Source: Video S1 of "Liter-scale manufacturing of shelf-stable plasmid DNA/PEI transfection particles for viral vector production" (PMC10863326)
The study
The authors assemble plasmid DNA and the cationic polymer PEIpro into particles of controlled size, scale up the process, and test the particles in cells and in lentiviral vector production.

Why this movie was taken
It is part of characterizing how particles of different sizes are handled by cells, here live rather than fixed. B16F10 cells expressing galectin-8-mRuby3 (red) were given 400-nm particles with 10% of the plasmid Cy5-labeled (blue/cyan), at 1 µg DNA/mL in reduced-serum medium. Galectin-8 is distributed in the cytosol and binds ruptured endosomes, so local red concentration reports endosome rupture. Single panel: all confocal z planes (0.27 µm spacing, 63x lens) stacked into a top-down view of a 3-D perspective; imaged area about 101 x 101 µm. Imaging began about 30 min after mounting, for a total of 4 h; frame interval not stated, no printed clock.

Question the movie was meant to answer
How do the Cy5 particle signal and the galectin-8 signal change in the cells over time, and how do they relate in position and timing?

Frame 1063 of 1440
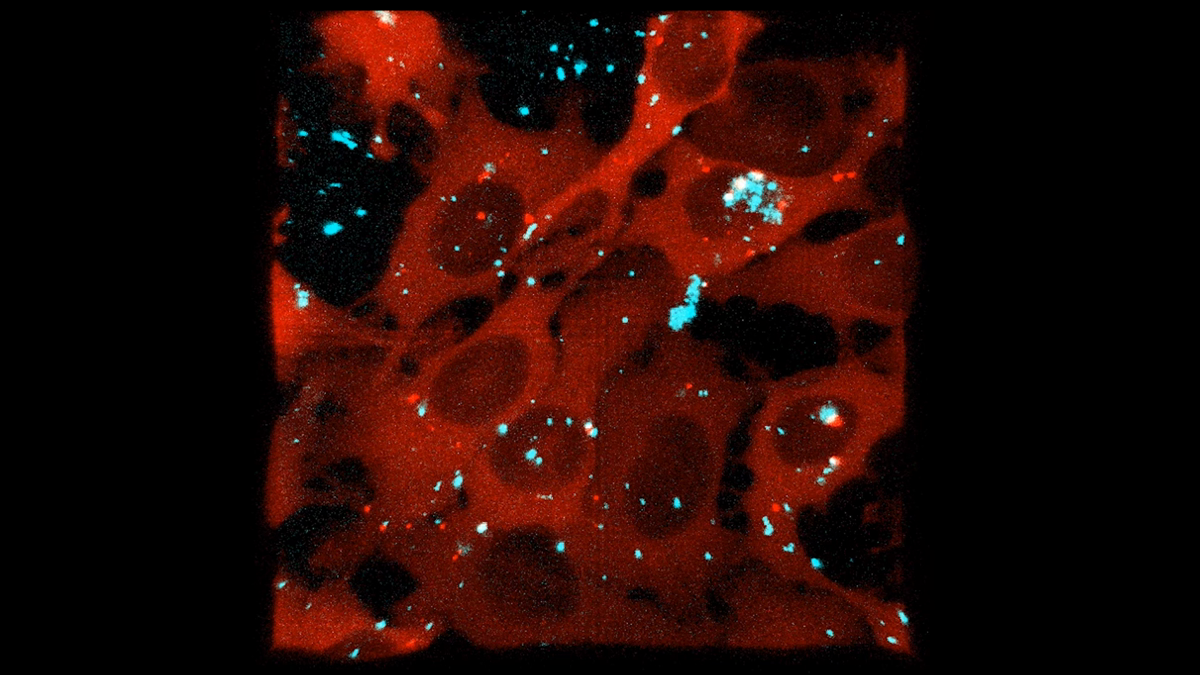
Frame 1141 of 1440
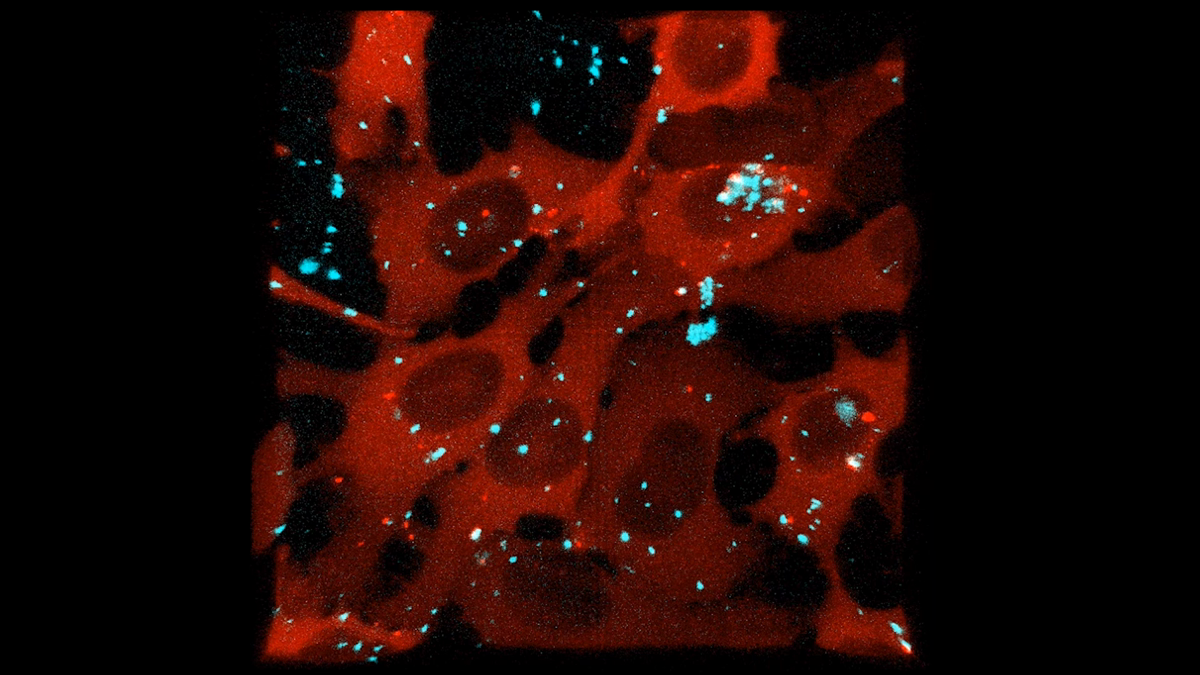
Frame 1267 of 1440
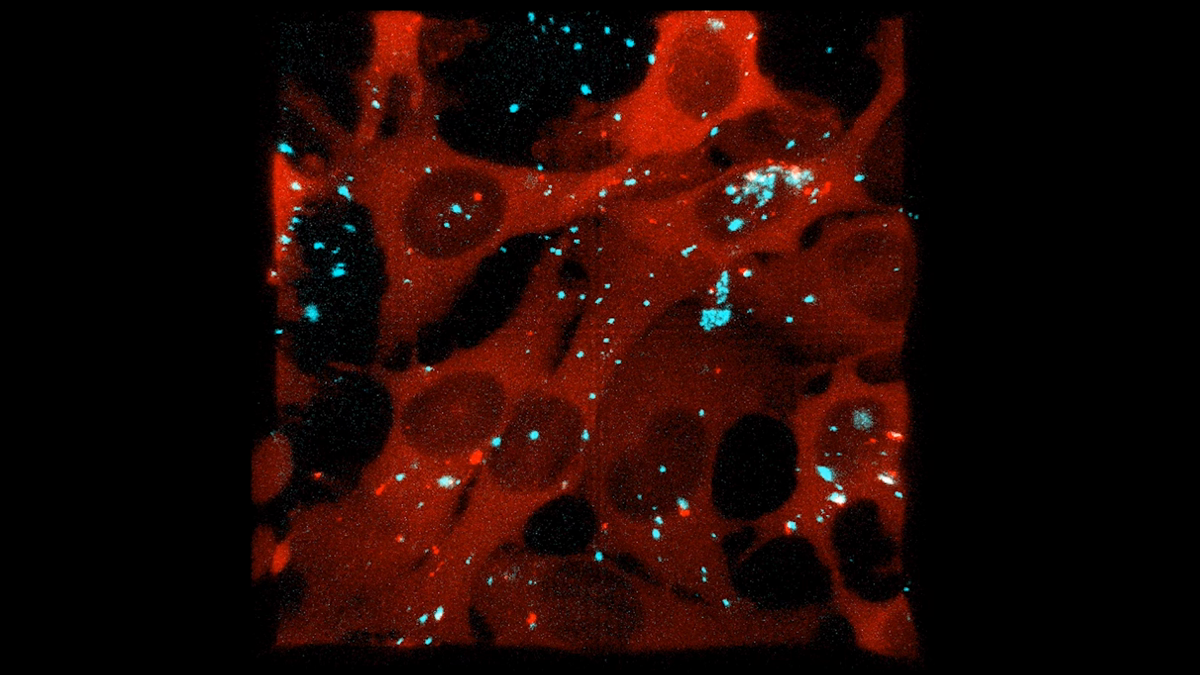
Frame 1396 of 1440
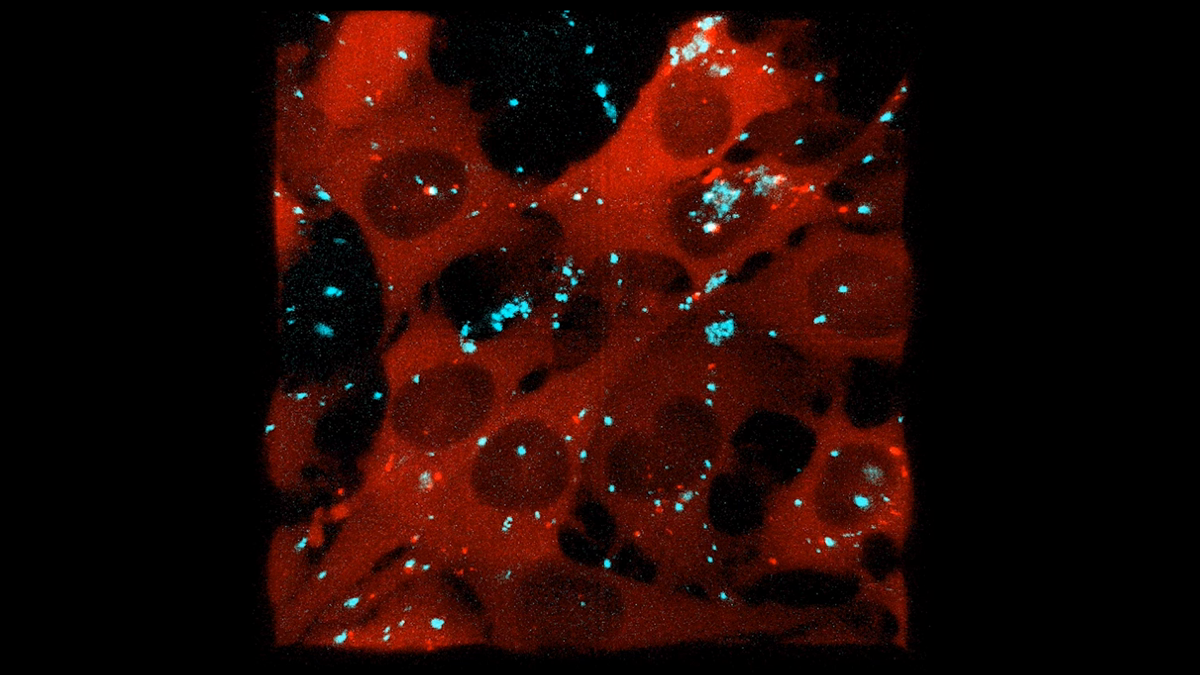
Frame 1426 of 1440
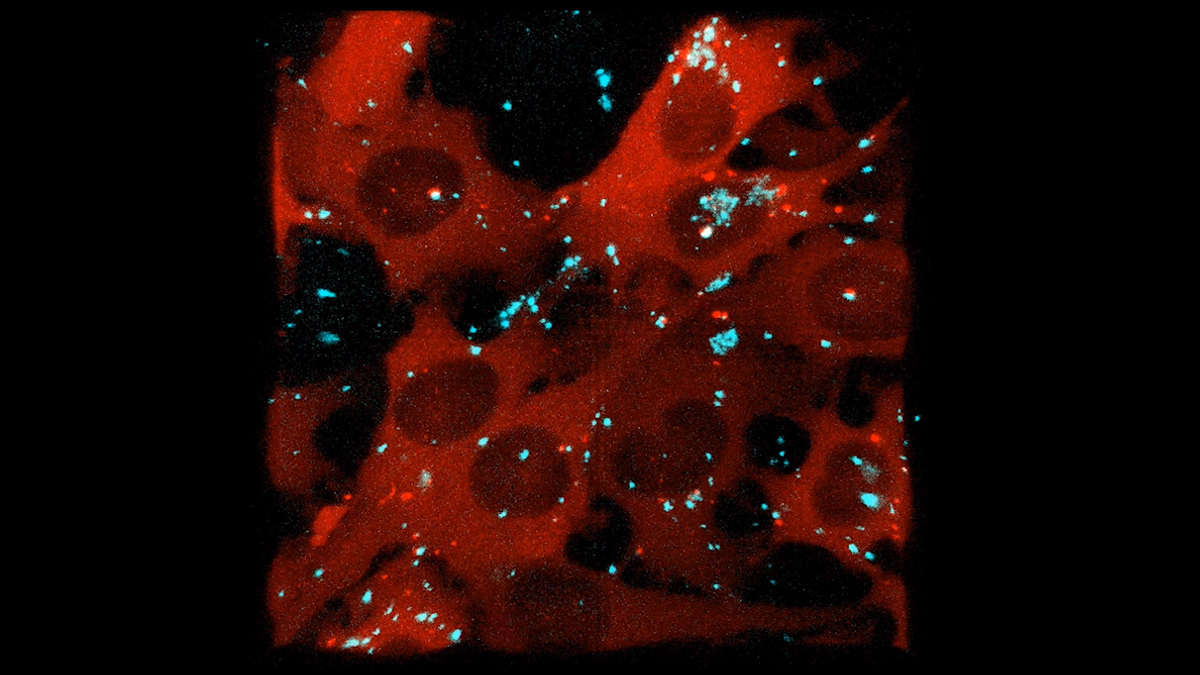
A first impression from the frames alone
An old galectin-8 remnant may merge with a newly arrived particle, imitating a fresh rupture. Seen: a galectin-8 spot left by an earlier rupture persists over the nucleus while a compact Cy5-only particle sits a few micrometres away (1141-1344). By eye the two draw closer. At 1385 the particle is white and the old spot is no longer visible as a separate body. From 1396 a galectin-8 patch adjoins the particle. Note 18 read this as a new rupture. Inference: the old damaged compartment, possibly an autophagosome or lysosome, may instead have docked or fused with the particle's compartment, or its damaged membrane may have helped rupture the neighbour. If so, galectin-8 appearing beside Cy5 is not always a rupture at that moment, and delays measured from it would be biased.

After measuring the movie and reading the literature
New rupture beside an old spot, not merger
When one DNA particle over a cell's nucleus suddenly gains the membrane-damage marker, an older damage spot is still visible about 4 micrometres away, so the new signal is most likely a fresh rupture and not that old spot merging with the particle.

Galectin-8 collects on torn endosomal membrane, so red appearing on a Cy5-DNA particle is normally read as rupture at that moment. The first reader asked whether one such late event, over the left-hand cell's nucleus, was instead an old galectin-8 remnant docking with the particle. Two decisive tests cannot be run: depth is lost in this top-down projection, and there are no LC3 or LAMP1 markers. What remains is one event in one cell.

The file repeats each of 91 stacks for 15-18 frames. The reader's sample missed stacks 1348 and 1363. Before them the description holds: an old galectin-8 spot persists near a Cy5-only particle. Their distance fluctuates between about 21 and 34 pixels, 3.3 um at 1333.

At 1348 the particle turns white. In the same stack the old remnant is still there, split in two, 4.3 um away. Separate red bodies read as its pieces persist at 1363, 1378, 1396 and 1411, so it was not gone at 1385. Signal is not conserved: remnant plus particle gives 15.9-19.6k over the six last stacks, against 9.4k (SD 1.1k) for the remnant in 15 earlier ones. Bleed-through is unlikely, since similar Cy5 brightness gave little red for nine stacks.

The earlier rupture over the same nucleus rose from 4.6k to 11.5k over three stacks, a similar size. Elsewhere in the movie, five other clean onsets show a Cy5-only particle turning white or gaining a touching red patch. In three no separate red spot is seen in the crop beforehand, and in two the nearest was 34 and 53 pixels away. A neighbouring remnant is therefore not needed. I read this event as an ordinary fresh rupture near an old remnant, about 90% likely.

Some measurements go the other way. The remnant splits and loses about 1.5k just as the new signal appears. Its pieces vanish around 1396 and 1426 while the patch gains 2k and 1.6k. Late coalescence, or a brief contact between stacks about 2.6 min apart, is not excluded. No contact is seen in six stacks, and the lobe at 1396 points away from the remnant. Whether the remnant helped cause the rupture is untested. Video S3 does not show these galectin-8 bodies in its plane; Video S2 was only glanced at.

Figure 2F shows this ordinary sequence, and the text already warns that late new puncta could not be told from old ones that had moved. The general caution is the authors' own; the specific merger is not supported at onset.

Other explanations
1) The old remnant docks or fuses and supplies the new red at onset (about 2%): against, it coexists at 4.3 um and signal is not conserved.
2) Fresh rupture plus a minor or late merger of remnant pieces (about 6%). For: between 1378 and 1396 one 4k piece vanishes while the patch gains 2k; between 1411 and 1426 a 3k piece vanishes while the patch gains 1.6k. Against: no contact or bridge in any of 6 stacks (1348-1426), visible pieces stay about 22-36 px away, and the red lobe at 1396 is on the side away from them. Falling combined red fits fading but, with clipping, does not exclude this.
3) The damaged remnant helped rupture the neighbour without merging: untested. 1 event cannot show or exclude it; the 5 other clean onsets show it is not required.
4) Rendering artefact or Cy5 bleed-through (<1%): similar Cy5 brightness gave little red for nine stacks, and red later lies beside Cy5.

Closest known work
PMC10863326 (source; opened) is nearest: same rupture sequence, and it already warns that late puncta are ambiguous. It does not follow this pair of bodies; what is left is only a one-event check that rejects merger at onset.
PMC12217163 (passages opened): live imaging of galectin-marked damaged endosomes with lipid nanoparticles; the passages returned show no remnant-particle merger.
PMC7156650 (passages opened): galectin-9 foci after drug-induced vesicle damage; no merger in the passages returned.
PMC7887203 (not opened, abstract opening only): galectin-9 high-throughput assay.

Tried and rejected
Depth from Video S3: faint Cy5 at the particle near S3 frames 77-81 and 88-91, never the galectin-8 spot, so relative depth is unresolved. Nuclear segmentation failed at stacks 1348-1426, so plain distances were used. Automatic onset survey: 164 tracks, 8 candidates, 6 clean by eye; it is incomplete (it did not list the 889-904 rupture over the same nucleus), so no rate is claimed. Checks returned nothing and were rerun as 12 and 24. Four searches gave no paper on galectin-positive remnants fusing with particle endosomes; this is not proof of absence.

